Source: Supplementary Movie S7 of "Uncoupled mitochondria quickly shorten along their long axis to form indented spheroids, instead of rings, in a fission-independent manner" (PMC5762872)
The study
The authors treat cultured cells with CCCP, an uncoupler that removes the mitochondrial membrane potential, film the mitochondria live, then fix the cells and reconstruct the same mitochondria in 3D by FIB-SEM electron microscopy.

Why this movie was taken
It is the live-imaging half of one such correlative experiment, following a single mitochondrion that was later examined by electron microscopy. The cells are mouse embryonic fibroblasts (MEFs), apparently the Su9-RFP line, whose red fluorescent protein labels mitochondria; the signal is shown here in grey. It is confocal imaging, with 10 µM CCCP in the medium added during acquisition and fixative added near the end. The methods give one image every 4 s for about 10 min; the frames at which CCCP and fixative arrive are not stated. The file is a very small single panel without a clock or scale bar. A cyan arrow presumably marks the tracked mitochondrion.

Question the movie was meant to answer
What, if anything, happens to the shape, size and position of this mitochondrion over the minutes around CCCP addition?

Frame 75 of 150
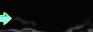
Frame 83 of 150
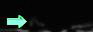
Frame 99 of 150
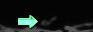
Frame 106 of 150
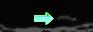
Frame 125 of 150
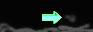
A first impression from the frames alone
Folding occurs when the trailing end catches up with a slower leading end, suggesting compressive buckling. Seen: between frames 77 and 83 the outer, trailing end moves inward farther than the inner end and the tubule folds. Between frames 106 and 111 the outer end again advances much more than the inner end, and the tubule becomes a C. The first fold reopens and the second does not. Inference: motors or microtubule movement push the organelle against a stalled front, so curling may begin as mechanical buckling that a depolarised mitochondrion later fails to reverse. The earlier notes describe the two folds but do not link them to one cause.

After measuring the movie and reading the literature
A moving mitochondrion folds when its front stalls
In one uncoupler-treated cell a travelling mitochondrion folded sharply twice while its rear end gained on its front end, but whether the rear pushed the tubule into a fold is untested, and at least two other mitochondria in the study became hollow bodies while almost stationary.

The mechanism first: the tests that could separate pushing from passive bending either cannot be run on this film (labelled microtubules, motor inhibition) or gave no support. End-speed mismatch does not precede bending at 4-second sampling. Nor does my own preferred account pass its test: the tubule had not shortened significantly before the fold that persisted (p = 0.09).

The movements themselves are real, in one mitochondrion and two large folds. In frames 77-83 the rear end advanced about 12 pixels and the front about 6.5; the tubule arched and was straight again by frame 90. In frames 106-109 the rear advanced about 12.5 and the front about 4. The front then doubled back, giving a C by 110-111 and a ring by 114-116. An independent trace agrees for the second fold. Arrow halo makes the first fold's rear end uncertain step by step, though not in its net change.

The second fold has one suggestive feature: the rear kept about 4 pixels per frame while the front fell from 3 to 0.5. A driven rear behind a stalled front would look like this. So would a front end that turned back on its own. If a tubule keeps its length, ends converging and bending are one event seen twice, so the correlation cannot decide.

Bending is also common here. It occurs before CCCP, and 3 of the 4 bends examined afterwards reopened. After the last fold the body drifted back and a short tail reappeared.

The other movies limit any general claim. A hollow body forms in 5 of 5, and in 0 of 5 during sustained travel with this folding. Measured travel is small in two: S1, which folds and rounds while its centroid moves about 3 pixels in frames 85-88, and S5, which shifts under 1 pixel in frames 46-70. S3 shifts about 7 pixels for a 52-pixel body; S2 and S4 could not be tracked reliably. Travel-driven buckling is therefore not required in at least two cases.

The paper reports bending and shrinkage into rings and blames lost structural support. Its figures for this experiment show the method and the final cup, with no end tracking. The nearest outside result, PMC6013701, already shows rear tips outrunning front tips in normal retrograde transport. What remains new is one fold, at one front stall, that went on to a CCCP-rounded form. Its cause is untested.

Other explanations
1. Compressive buckling, a driven rear pushing on a stalled front: about 30% as the main cause of fold 2.
For: rear speed steady at about 4 px/frame across the front stall; contour mostly kept until frame 82 in fold 1; length not clearly reduced before fold 2; a faster rear tip is known in normal retrograde transport (PMC6013701).
Against: with roughly fixed length, ends converging and bending are the same event; no lead time; the front tip reversed rather than only stalling; no obstacle or microtubule seen.

2. The front end turned or was pulled back independently: about 15%.
For: the tip hooks up from frame 108 and travels backward in 109-111; a front hook at 100 also began with the tip moving back 2 px; the whole body then drifts back.
Against: no track label; rear kept advancing.

3. Tilt or focus: about 10%.
For: brightness and focus change at 85-88; traced length falls at 83-86 and 108-111.
Against: the arch and C are resolved in plane; summed signal stays about 2,100-2,330 in frames 106-115, apart from 1,998 just before at 105.

4. Drift, splice or arrow overlay: rejected as the cause. Ends move relative to each other and to the network.

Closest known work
Nearest: PMC6013701 (opened by keyword passages). Rod-shaped mitochondria in untreated Xenopus melanophores; about 80% of retrograde runs retract, rear tip about 30% faster than the leading tip, attributed to dynein load sharing. Same: rear outruns front during transport. Differs: axial shortening rather than folding, no uncoupler, direction known.

PMC10008531 (opened by keyword passages): cytoskeletal filaments exert forces on mitochondria; microtubules favour elongation, vimentin and actin increase bending. Differs: no CCCP, no end-speed test.

PMC5762872 (source, opened): CCCP tubules bend, shorten and become indented bodies; no link to transport.

What is left as new: in one mitochondrion, a fold that began at a front stall went on to the CCCP-induced rounded form. Searches returned no paper making that link, judged from titles and abstract openings.

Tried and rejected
Automatic skeleton tracing over all frames: unreliable where halo or network touches the tubule (68-82, 86, 96), so hand-placed ends were used.
Precedence test: nothing except at zero lag.
Progressive shortening before fold 2: not significant, so my earlier statement that shortening prevented recovery is weakened.
Centroid travel in other movies: S1 and S5 (frames 46-70) usable; S3 shifts about 7 px for a 52-px body in frames 37-47; S2 and S4 tracking broke up on the arrow and neighbours and is not used. My earlier statement that S2-S5 all show little travel was too wide.
Discarded: contour at 111, centroid at 110 (merged with network).
'Inward' not verifiable: neither the nucleus nor microtubules are visible.
Movie S6 not opened because of the five-movie limit. No untreated stationary control.

